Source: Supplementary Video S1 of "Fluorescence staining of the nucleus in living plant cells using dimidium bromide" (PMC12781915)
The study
The authors test dimidium bromide (DimBr), a commercial fluorescent dye whose fluorescence increases with DNA or RNA, as a quick stain for nuclei in living plant cells, across cell types and species.

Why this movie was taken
To test whether the dye can be used for live time-lapse imaging. A leaf epidermal cell of Arabidopsis thaliana (Columbia-0 is the accession used in the paper), stained with 20 µM DimBr, is filmed by confocal microscopy. The blue-outlined rectangle marks the area irradiated with a 458 nm blue laser (argon, 0.2% intensity). In Arabidopsis epidermal cells DimBr labels nucleoplasm and nucleolus; the paper also reports cytosolic and punctate DimBr signals in plant cells. The colours are not defined in the available text: magenta is probably DimBr and cyan probably chlorophyll autofluorescence. Single panel; one image every 10 s, with a printed clock from 0 to 600 s. Scale bar 8 µm.

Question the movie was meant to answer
Can a DimBr-stained nucleus be followed over time in a living cell, and what, if anything, happens to its position while part of the cell is irradiated with blue light?

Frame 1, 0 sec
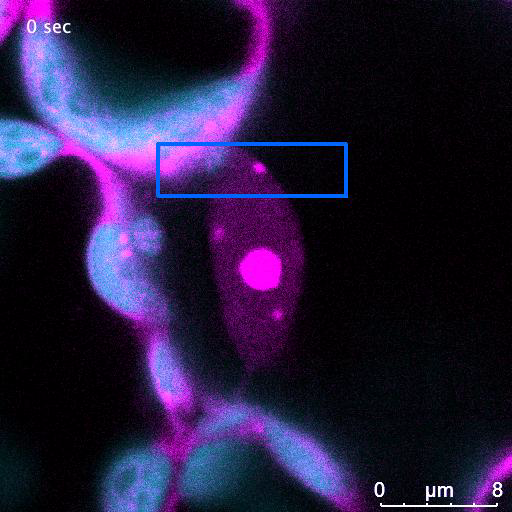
This is a living leaf epidermal cell, mostly filled by a vacuole (the unstained dark interior), with its nucleus and plastids confined to thin cytoplasm. DimBr fluoresces more when bound to DNA or RNA, and here it outlines a spindle-shaped nucleus about 16 µm long and 6 µm wide. The RNA-rich nucleolus, where ribosomes are assembled, is by far its brightest part. Three small spots on or in the nucleus may be chromocenters, the compact heterochromatin of Arabidopsis nuclei, though dye-positive cytoplasmic puncta lying against it are also possible. Chlorophyll-bearing plastids line the neighbouring cell margins; some of the larger ones probably belong to underlying mesophyll cells.

Plant nuclei are not fixed in place. In other work on Arabidopsis leaves, strong blue light sensed by phototropin 2 moves nuclei through actin filaments, and in pavement cells attached plastids appear to help carry them. The 458 nm rectangle covers one tip of this nucleus and part of the adjacent plastid-rich cytoplasm, leaving the nucleolus outside, so the experiment can ask whether the nucleus leaves the light.

For now the nucleus looks intact: its edge is smooth, the nucleolus is round and the dye is retained. A plastid seems to touch its irradiated tip, but one frame cannot show attachment or motion.

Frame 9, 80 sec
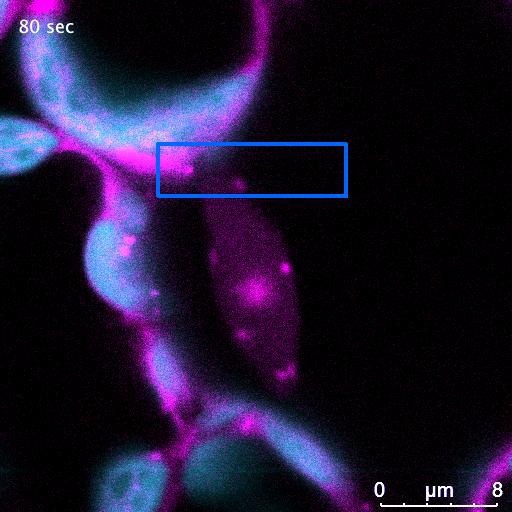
The nucleus has begun to move away from the irradiated zone. It drifts only slightly for the first 50 s, then its nucleolus and far tip shift about 1.5 to 2 µm away from the light over the next 30 s while its long axis tilts; part of the near tip remains in the rectangle. Neighbouring cell margins hardly move, so this is not simply the leaf drifting. Actin-driven avoidance is a plausible cause, but spontaneous movement is also possible, and one cell cannot separate them. The faint plastid at its tip comes and goes in the section, then fades by 80 s without visibly travelling with the nucleus, while the large plastids stay put; nothing here supports plastids towing it.

The nucleolus becomes ragged, then faint, between 60 and 80 s, while nucleoplasmic dye persists and new puncta appear along the nuclear edge and far tip. Probably the nucleus has rolled or moved in depth, leaving the nucleolus out of the optical section, although real nucleolar change cannot yet be excluded. Cytoplasmic puncta and a small plastid also shift, suggesting active cytoplasmic transport.

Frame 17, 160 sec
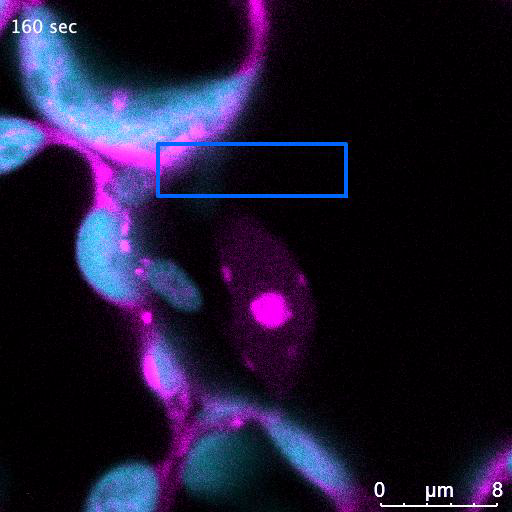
The nucleus has now left the irradiated zone. Its near tip clears the rectangle between 90 and 110 s, and the nucleus then slows sharply, ending about 1 µm outside. The near tip retreats by roughly 2 to 2.5 µm while the far tip barely advances, so the nuclear profile becomes shorter and plumper. Tilting through the optical section, a real change of shape, or both could explain this. Stopping just beyond the light fits an avoidance response, but does not prove one.

The nucleolus almost vanishes by 110 to 120 s, then returns bright and compact by 150 s. A quick return favours the earlier explanation of rolling or moving in depth over nucleolar breakdown, and the puncta around the nucleus change too, as rotation would predict.

A small plastid comes into focus between the cell margin and the nucleus without visibly touching it, while dye-positive puncta keep relocating. The cytoplasm therefore remains motile, probably through actomyosin, and plastid towing still has no support.

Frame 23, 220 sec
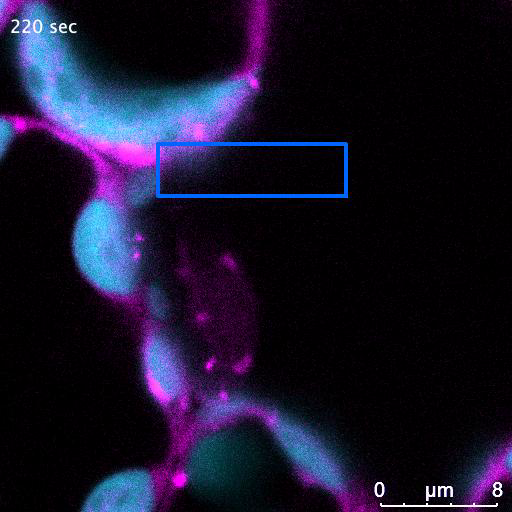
The nucleus pauses outside the light until about 170 s, then turns sideways toward the cell margin, travelling about 4 µm by 220 s at roughly 0.1 µm/s. Until 200 s this run follows the edge of the irradiated zone, staying within about 1 µm of it, and the nucleolus even rises more than 1 µm toward the light before fading. Only in the last 20 s does the gap widen to about 3 µm, as the light-facing tip fades, so part of that may be tilting. Simple avoidance therefore doesn't explain this leg. In other Arabidopsis pavement cells, partly irradiated nuclei either avoid the light with attached plastids or move parallel to actin bundles without them (PMC4911103); the second type, or spontaneous movement, could look like this.

The nucleolus stays bright to 190 s, dims by 200 s and is lost by 210 s, while the nucleoplasm persists and edge puncta fade, then reappear elsewhere. This repeat loss further supports the nucleus rolling or moving in depth over nucleolar breakdown.

A small plastid, perhaps the one seen earlier, reappears ahead of the nucleus and moves the same way without visible contact, so shared cytoplasmic flow is possible, but towing is not shown. Puncta also appear inside the irradiated area around 180 s, suggesting that light has not halted transport there.

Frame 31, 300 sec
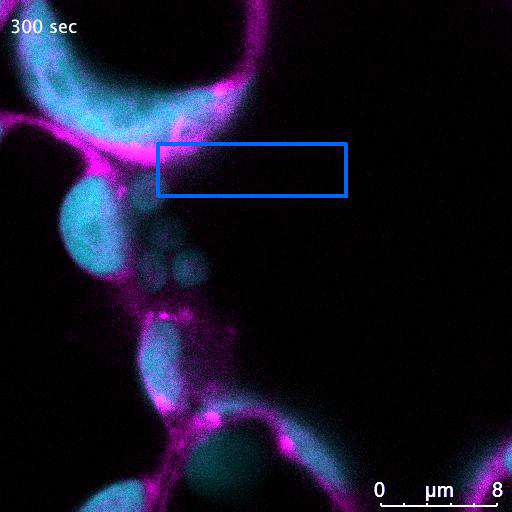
The nucleus resumes travelling away from the irradiated zone, toward the cell-margin junction. Its light-facing edge is now about 8 µm from the rectangle, up from about 3 µm, while its far end advances little. The visible profile therefore shortens by roughly half; together with its near-disappearance around 240 to 250 s and a nucleolus still out of view, this suggests that much of the nucleus has tilted or sunk out of the section. The path fits avoidance again, but the earlier sideways leg keeps other movement open.

At 260 to 270 s a thin cytoplasmic strand runs from the nuclear tip out across the vacuole, carrying dye-positive puncta continuous with those on the edge. Such transvacuolar strands usually hold actin bundles in plant cells, so this may be a track or tether for the nucleus, though no force on it is visible. Many edge puncta are thus probably cytoplasmic, making chromocenters a weaker reading.

Small plastids, probably the epidermal cell's own, gather on the nucleus's trailing side, while another beside it moves about 3 µm with it from 260 to 300 s. This co-movement gives plastid-assisted transport its first modest support, though shared actin-driven flow would look the same.

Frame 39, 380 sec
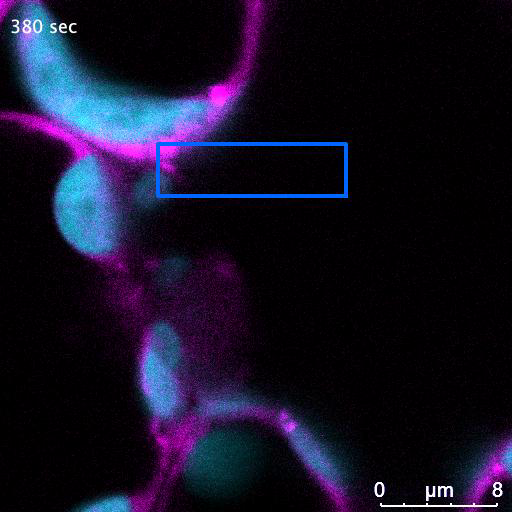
The nucleus spreads back into the optical section. Between about 310 and 350 s its dim profile roughly doubles in length, and its light-facing edge comes within about 2.5 µm of the rectangle, as expected if much of the earlier shortening was tilting or sinking rather than travel. The edge then withdraws about 1 µm, ending about 3.5 µm from the light at 380 s, while the flank widens toward the vacuole. The nucleolus is still missing, as expected if the section only grazes the nucleus. Neighbouring plastids shift by up to about 1.5 µm and change outline, so slight focal drift may contribute, and this small withdrawal is weak evidence for avoidance.

Two or three small plastids shift toward the nucleus by 330 s, then most fade where its profile spreads, probably passing above or below it. Another stays at the rectangle's edge throughout. This uneven behaviour weakens the case for plastids carrying the nucleus, though contact outside the section remains possible.

Beaded puncta line the nuclear flank until about 350 s, then disperse, while others rearrange along the lower cell margin within 10 to 20 s. Cytoplasmic transport, probably actomyosin-driven, therefore continues while the nucleus makes little net progress.

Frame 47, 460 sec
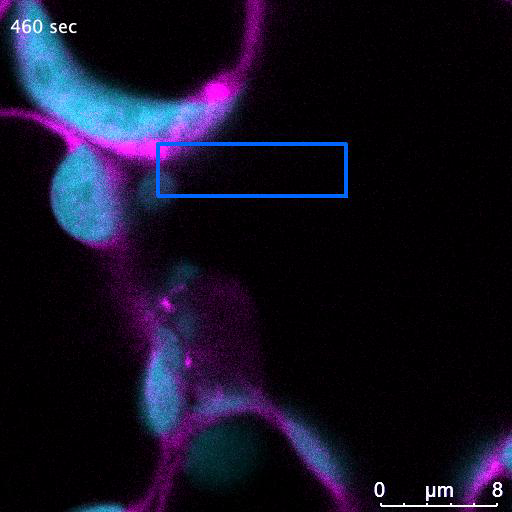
The nucleus keeps edging slowly away from the irradiated zone. Its light-facing edge barely moves until about 420 s, then retreats so that the gap grows from about 3.5 µm to 5 µm, while its far end stays near the lower cell margin and its flank bulges about 1 µm into the vacuole side. Neighbouring plastids also shift by up to about 1 µm, in differing directions, so such a small change could be renewed tilting or focal drift as easily as avoidance. The nucleoplasm remains dim and even and the nucleolus is still absent, as expected if the section continues to graze the nucleus.

Dye-positive puncta gather in the cytoplasm beside the nucleus from 390 s, are most numerous at 420 to 430 s, then thin out. This is probably actomyosin-driven organelle traffic, and it continues with little net nuclear travel. A small plastid stays near the light-facing tip as it withdraws, but the one at the rectangle's edge remains behind, so plastid towing is still undecided.

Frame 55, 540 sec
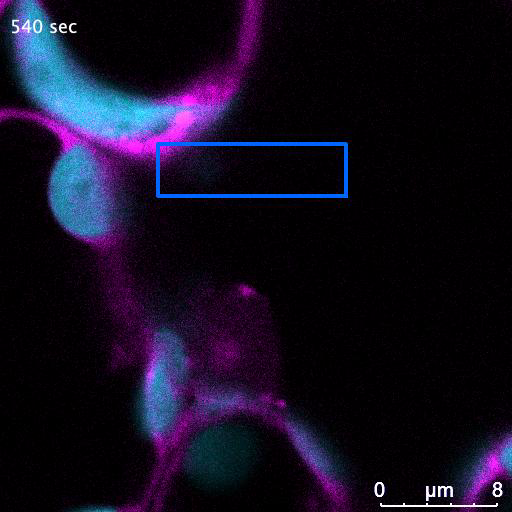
The nucleus keeps easing away from the irradiated zone, and its nucleolus probably comes partly back into the section. The light-facing edge withdraws a little under 1 µm, to a gap of just under 6 µm, while the flank bulges another 1 µm toward the vacuole. A diffuse spot brighter than the nucleoplasm emerges at 470 to 480 s and stays through 540 s. Its size and persistence suggest the nucleolus seen at its edge, supporting the idea that it had been out of the section rather than dissolved. It also means some of the apparent retreat could be rotation.

The small plastid at the rectangle's edge goes the other way: it moves fully into the light between 500 and 510 s, then fades, probably leaving focus. That plastid is clearly not towing the nucleus, and organelles here do not share one avoidance response or one uniform flow. The plastid at the nuclear tip also fades, leaving its role unresolved.

Dye-rich material along the upper cell margin elongates around 500 s and breaks into puncta by 530 s, so cytoplasmic traffic remains vigorous there. It lies on the inner face of the adjoining cell's chlorophyll layer, so it probably belongs to that neighbour.

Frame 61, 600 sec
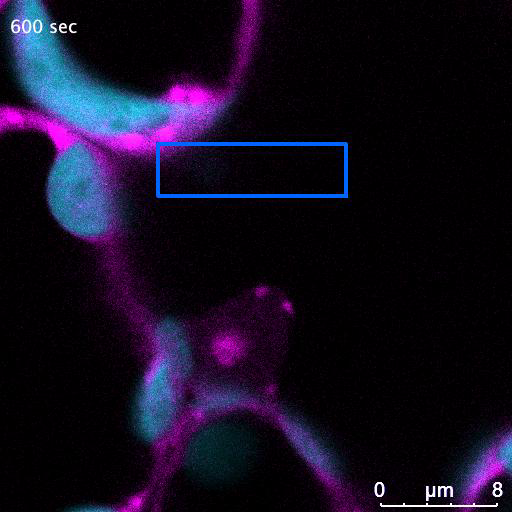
The nucleus changes outline beside the lower margin while its nucleolus comes fully back into the section. Its vacuole-side flank advances another 1 µm and that end of the light-facing edge stays about 6 µm from the irradiated zone, but the end nearer the side margin draws back by about 1 to 2 µm between 540 and 570 s. The rounded profile thus becomes angular, with two puncta at its vacuole-side corner; a pull at that corner or continued rotation could do this, and the section cannot tell which. The nucleolus stays diffuse until 570 s, then is bright and compact by 580 s with little sideways movement, as expected from rolling or a shift in depth. This strongly supports its earlier losses being optical rather than breakdown.

One of those puncta holds its place on the nuclear edge throughout and the other from about 560 s, moving with it. Chromocenters are therefore plausible again for these two, though attached cytoplasmic bodies would look similar. Other puncta cross the light at 550 s and are gone within 10 s, so rapid traffic, probably actomyosin-driven, continues there.

Over 10 min the stained nucleus remained trackable and ended outside the light, consistent with avoidance. Without an unirradiated control, its irregular path cannot establish light as the cause, and plastid towing remains unproven.

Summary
The nucleus of this leaf epidermal cell lies in thin cytoplasm beside a large vacuole, where nuclei are carried rather than fixed, usually by actin and myosin as known from other work. DimBr marks its nucleoplasm and, most strongly, its RNA-rich nucleolus. At 0 s one nuclear tip lay in the 458 nm zone. The nucleus began withdrawing at about 50–80 s, left the light by 90–110 s and paused. From about 170 to 220 s it ran sideways toward the cell margin, then moved or sank away by 300 s. Its profile spread back to within about 2.5 µm of the light by 350–360 s, so much of that retreat was tilting. It then eased away, ending near the lower margin about 6 µm from the light, with its vacuole-side flank still advancing and its outline turned angular. The nucleolus vanished twice and returned, by 150 s and gradually between 470 and 580 s, probably because the nucleus rolled or changed depth. Puncta and small plastids kept moving, so the cytoplasm remained active.

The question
The movie answers it partly. It shows clearly that a DimBr-stained nucleus can be followed in a living cell: dye and structure are recognisable at 0, 160 and 600 s, and continuing organelle traffic argues against gross toxicity. Tracking is not seamless, because the nucleus nearly leaves the section at 240–250 s and the nucleolus is missing for minutes. The nucleus does change position: its tip is inside the light at 0 s, outside by 110 s and 6 µm away at 600 s, with the nucleolus displaced about 6 µm. This fits blue-light avoidance, but the sideways leg, one cell, no unirradiated control and no pre-light baseline leave causation open. In other Arabidopsis pavement cells, partial irradiation induces both plastid-dependent avoidance and a plastid-independent movement parallel to actin bundles (PMC4911103), so even a light response here need not be avoidance.

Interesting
1. The nucleus changes from a 16 × 6 µm spindle to an angular profile about 7 µm across. End-on rolling is likely, but real rounding or pulling at its punctate corner is possible (moderate confidence). Z-stacks with a nuclear envelope marker would separate them; actin inhibitors or *myosin xi-i* mutants would test the motor.

2. A large plastid on the side margin travels about 5.5 µm over the movie, largely opposite to the nucleus, although it barely moved in the first 80 s. Margins shift only about 1 µm. Its rounded side bulges into the adjoining cell, so it probably belongs to that neighbour, and another plastid farther out in the neighbouring tissue also recedes by 200 s. Plastid movement in neighbouring cells or slow tissue and focal change could explain it (motion fairly certain, cause unknown). Plasma-membrane markers, z-stacks and *phot2* mutants would help.

3. DimBr-rich material near the irradiated zone grows into large clumps along the upper margin between 300 and 600 s. It lies on the inner side of the adjoining cell's chlorophyll layer, across a thin dark line that is probably the wall, so it is probably in that neighbour. It could be gathered organelles, dye accumulation or light stress (low confidence on cause). Organelle markers and matched cells without dye or without irradiation would test this.

